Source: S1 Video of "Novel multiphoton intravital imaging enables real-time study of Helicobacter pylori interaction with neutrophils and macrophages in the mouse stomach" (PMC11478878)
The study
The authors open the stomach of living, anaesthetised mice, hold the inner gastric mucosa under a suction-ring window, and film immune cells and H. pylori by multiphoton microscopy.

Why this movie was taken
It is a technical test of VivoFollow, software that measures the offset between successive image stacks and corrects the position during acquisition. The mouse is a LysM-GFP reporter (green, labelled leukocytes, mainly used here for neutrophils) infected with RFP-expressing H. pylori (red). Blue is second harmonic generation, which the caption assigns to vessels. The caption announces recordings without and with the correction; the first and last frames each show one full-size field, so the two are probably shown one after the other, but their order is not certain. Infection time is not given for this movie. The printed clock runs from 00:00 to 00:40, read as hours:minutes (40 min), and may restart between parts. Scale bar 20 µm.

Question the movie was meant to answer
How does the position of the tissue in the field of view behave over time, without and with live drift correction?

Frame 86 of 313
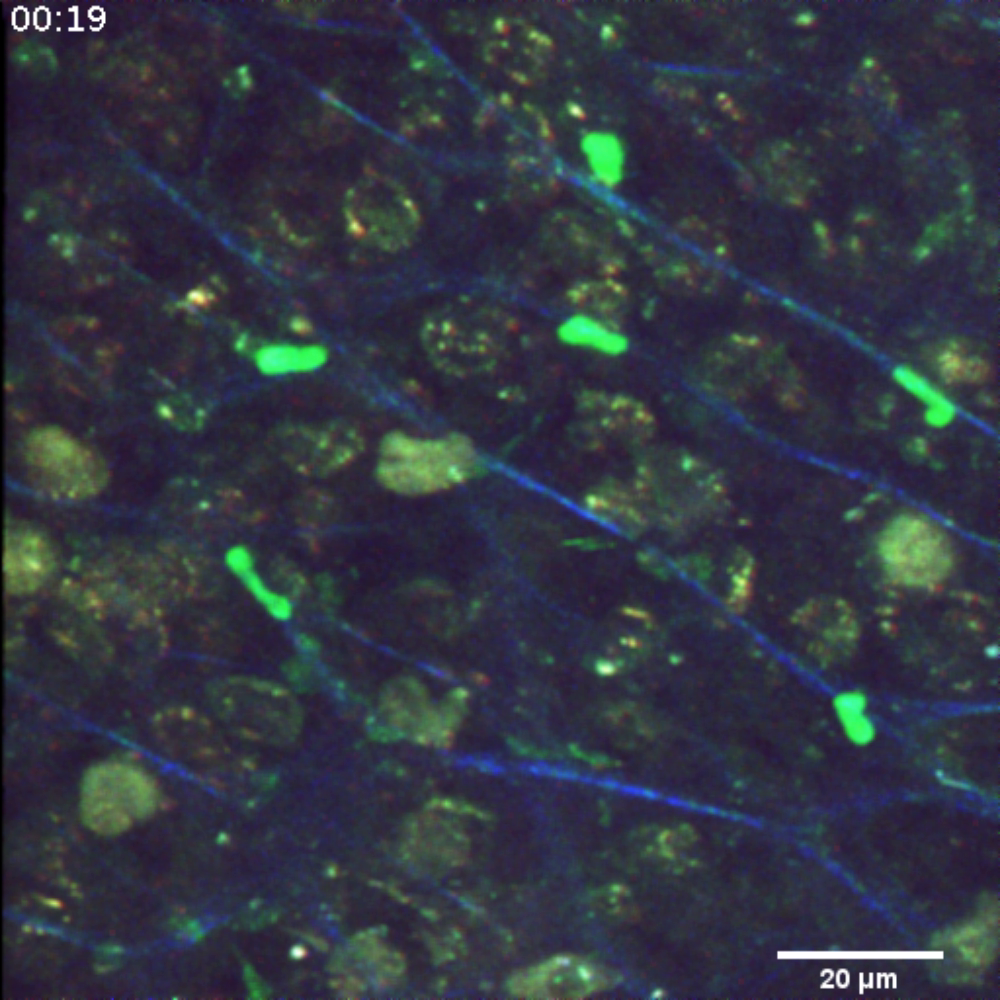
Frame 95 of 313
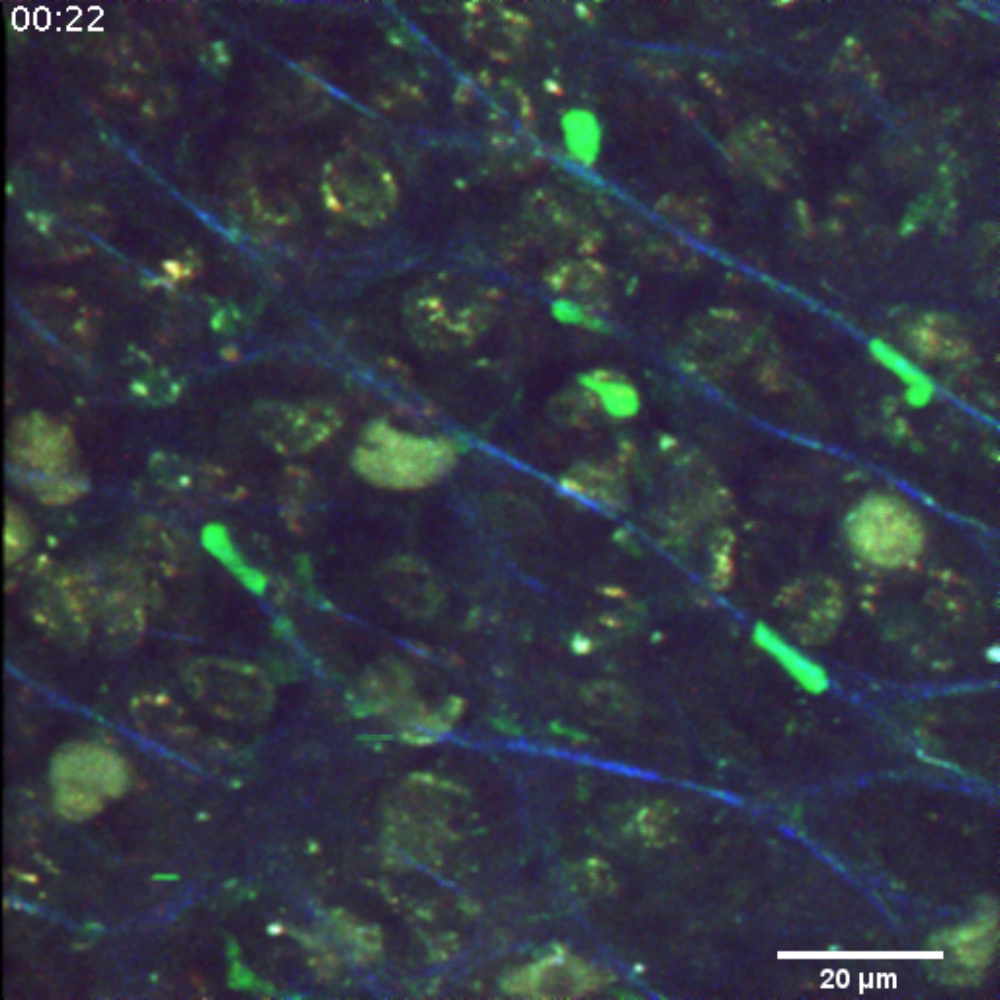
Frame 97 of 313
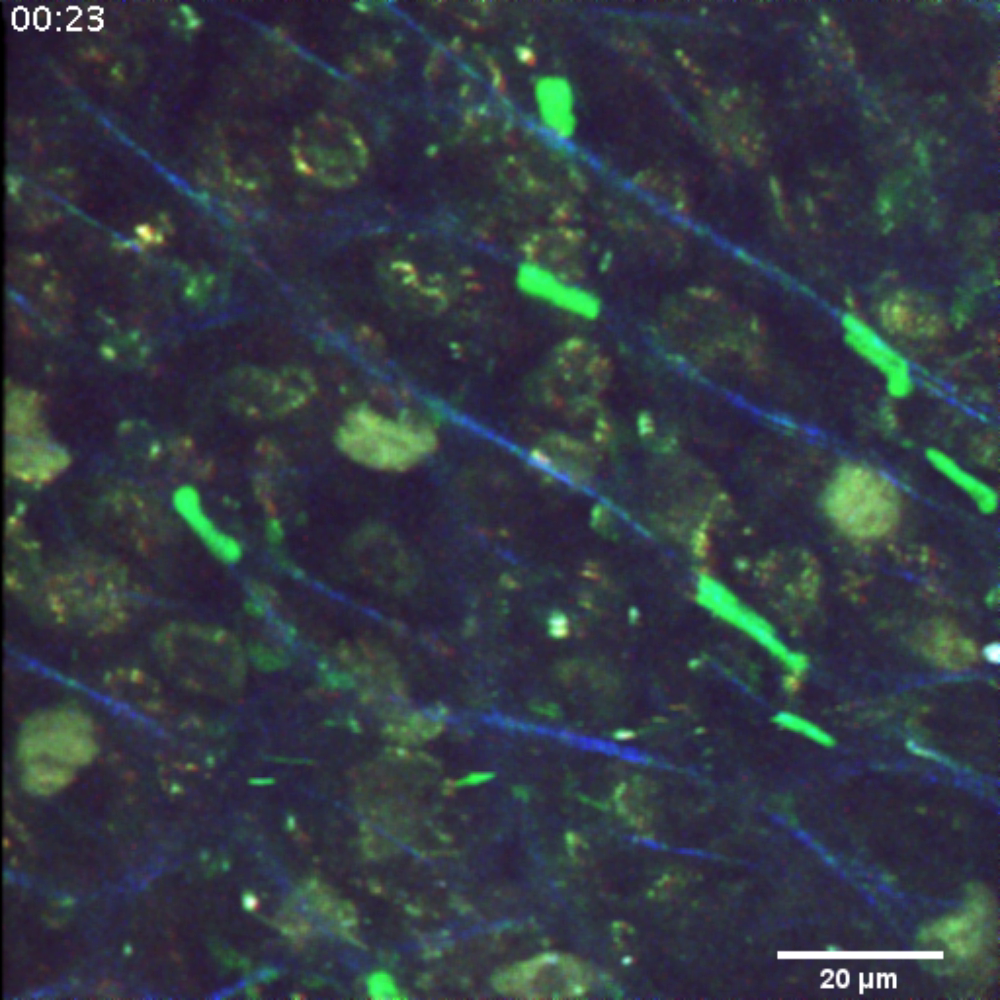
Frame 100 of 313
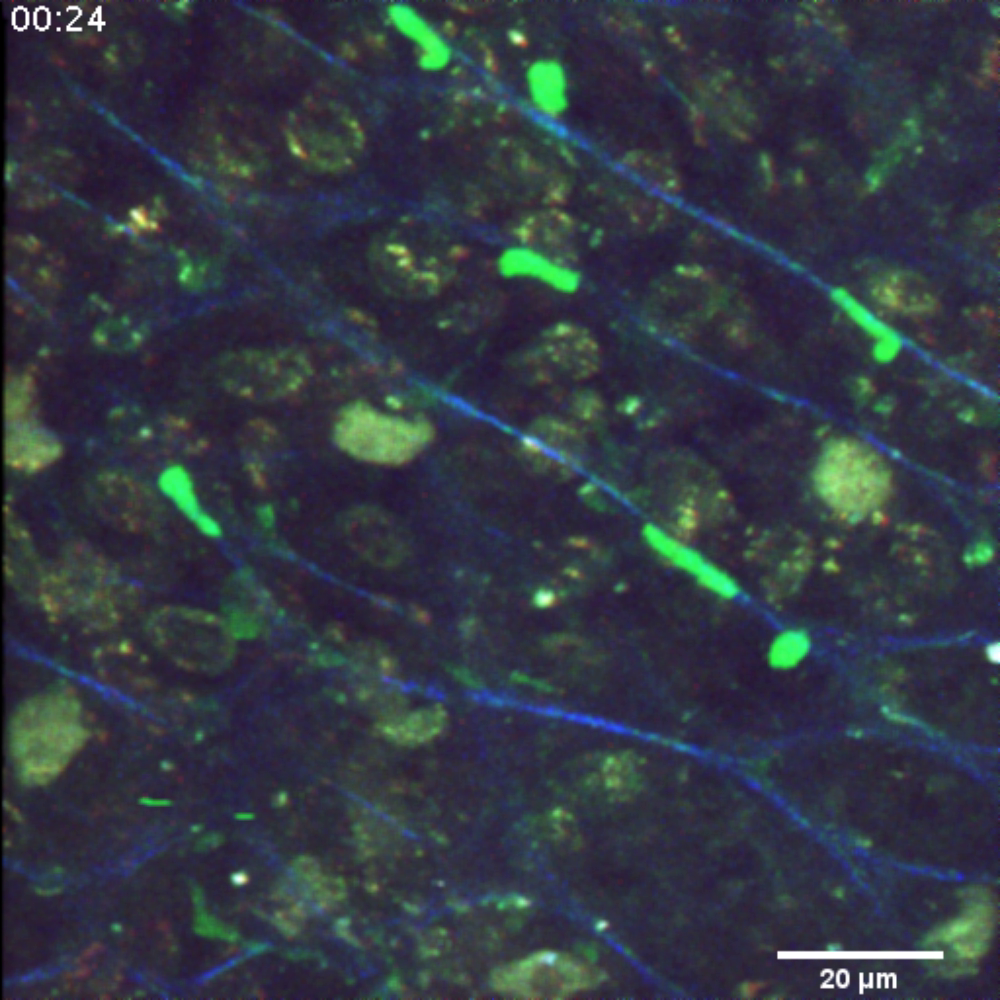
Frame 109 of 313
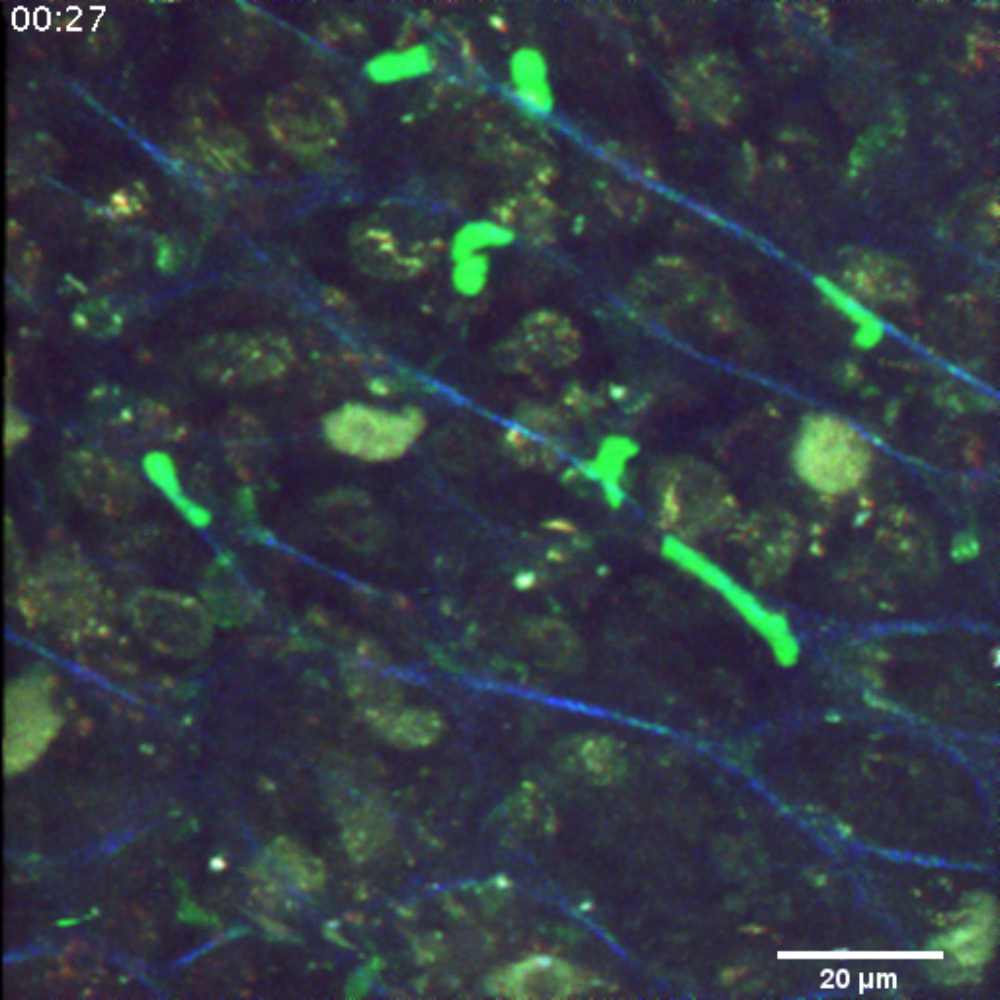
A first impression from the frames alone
A held cell slowly transfers its body from the strand to an off-strand bulb, possibly slow diapedesis. Seen: the cell begins as a rod along the strand with a small foot at one end (frames 78-100). From about frame 109 the foot enlarges beside the strand while the arm shortens (121-141). By 144-153 it is a compact body, mostly to one side, with little or no arm. The junction stays nearly fixed relative to the granular neighbour. Earlier notes called this cell 'held'. Inference: redistribution through a fixed point over about 25 min resembles a neutrophil passing through a pore in a vessel wall. Turning into an unlabelled side capillary, or rounding up in place, would look similar.

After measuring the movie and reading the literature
A stomach immune cell slides off its strand
In a living mouse stomach, one rod-shaped green immune cell lying along a fibre shifted, over about half an hour and past one nearly fixed spot, until more than half of its visible area was a rounded lump beside the fibre; whether it was leaving a blood vessel cannot be told, because no vessel wall or blood was labelled.

First, what is missing. Calling this diapedesis needs a vessel-wall or plasma label and 3D volumes, and this flattened, clipped movie has neither. The two indirect tests I could run do not support it: no lumen or paired wall is visible beside the cell, and passing GFP cells are no more common on strands than chance, 9 of 32 within 1.5 um against 23% expected.

What is seen is one LysM-GFP cell, probably a neutrophil, changing shape along a bright second-harmonic strand. After registering the 43 real time points, about one minute apart, I split it into parts on and off the strand. From frame 71 to 153 the on-strand part shrinks from about 18 to 6 square micrometres and the off-strand part grows from 2 to over 8, which is 58% of the visible cell at the end. The rear tip retracts 5.5 um between frames 109 and 153, while the hook stays within 0.73 um until frame 144. The foot is already growing at frame 71, earlier than noted, and a stub remains. At 144-150 the off-strand body throws out and withdraws a projection. The strand stays in focus, but total visible area falls 30% and the neighbouring cell changes size, so some out-of-plane movement is possible.

The neighbours speak against a general claim. Of four held cells tracked, only this one shows slow one-way transfer. The lower-left dumbbell keeps its place about 22 min, then empties its head and leaves along its strand in about 3 min. The top cell stays compact. The mid cell could not be tracked. By eye, cells on the central strand move on and off in both directions. S2, S3 and S4 gave no matched case, and S4 repeats the corrected half of S1.

The pace is not unusual: published neutrophils spend over 20 min inside vessel walls and about 12 min at the exit site. What would be new is only the tissue. The paper prints this field at 20 and 40 min to illustrate drift and does not mention the cell; Fig 3C suggests six weeks of infection.

I rate vessel or sheath exit at about 35%, rounding up beside a collagen fibre 30%, a side capillary 20%, and out-of-plane movement 15%. The shape change is real; its cause is untested. Raw stacks with a plasma dye and CD31 would decide.

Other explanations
1. Interstitial cell on a collagen fibre, retracting its rear and rounding up beside it (about 30%). For: arm within 0.6 um of a single fibre with no visible lumen; SHG normally reports collagen (established knowledge); the lower-left dumbbell, held about 22 min, changes head width 3.8-2.6-3.4-2.6 um, then leaves along its strand in about 3 min. Against: the index transfer is one-way and the hook hardly moves. Fibre contact is untested.
2. Turning into an unlabelled side capillary (about 20%). For: on the central strand, cells appear to move on and off at a junction within minutes, both ways (by eye, not tracked). Against: no branch or second cell at the bulb site; bulb reshapes at 144-150. Plasma is unlabelled, so this stands.
3. Tilt, depth drift or out-of-plane movement (about 15%). For: z uncorrected in this part (Fig 2), z-step 2-3 um, visible area falls 30%, neighbour changes size and red level, visible cell small for a whole neutrophil. Against: strand stays in focus and the bulb gains area while the arm loses it.
4. Splice, repeated frames or lateral drift: excluded.

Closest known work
Nearest, PMC6456621 (opened): two-photon imaging of neutrophil extravasation; cells stay over 20 min between endothelium and basement membrane, then leave at a second exit site with an elongated rear. Same: time scale, lagging rear. Differs: vessel-exit is established there, acute stimuli, not stomach. Left as new: only the tissue (gastric mucosa, probably chronic infection) and one described cell, with vessel exit unproven.
PMC13694715 (opened): wild-type neutrophils stay attached at the exit site about 12 min; most GPR84-deficient ones need over 30 min, with probing and long tails. Same: lagging tail. Differs: acute inflammation, venules.
PMC4504024 (opened): reverse transendothelial migration within minutes; relevant because direction here is unknown.
PMC9802210 (opened): live neutrophil imaging in colon mucosa; the passages read do not follow endothelial exit.
PMC3448630, PMC6303217 (not opened; abstracts): pericyte gaps, sub-endothelial crawling.
A stomach-specific search returned only the source paper for stomach.

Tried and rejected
Drift or splicing as cause: rejected. Loss of strand focus: rejected. GFP brightness as volume: rejected, clipped. Perfusion of strands from passing GFP cells: no enrichment; sample small and the skeleton includes some non-strand ridges. Held objects lie near strands more often (54% of 611 object-times, random 24%), but these are a handful of cells counted repeatedly. Lumen or double wall by cross-profile: none near the cell; an upstream double peak in the averaged profile probably comes from strand curvature, and the doubled line in frame 97 is tearing. Mid-cell tracking unreliable because neighbours merge. Not run: varying the on/off cut and threshold, applying the strand split to the comparison cells, tracking cells in S2-S4.

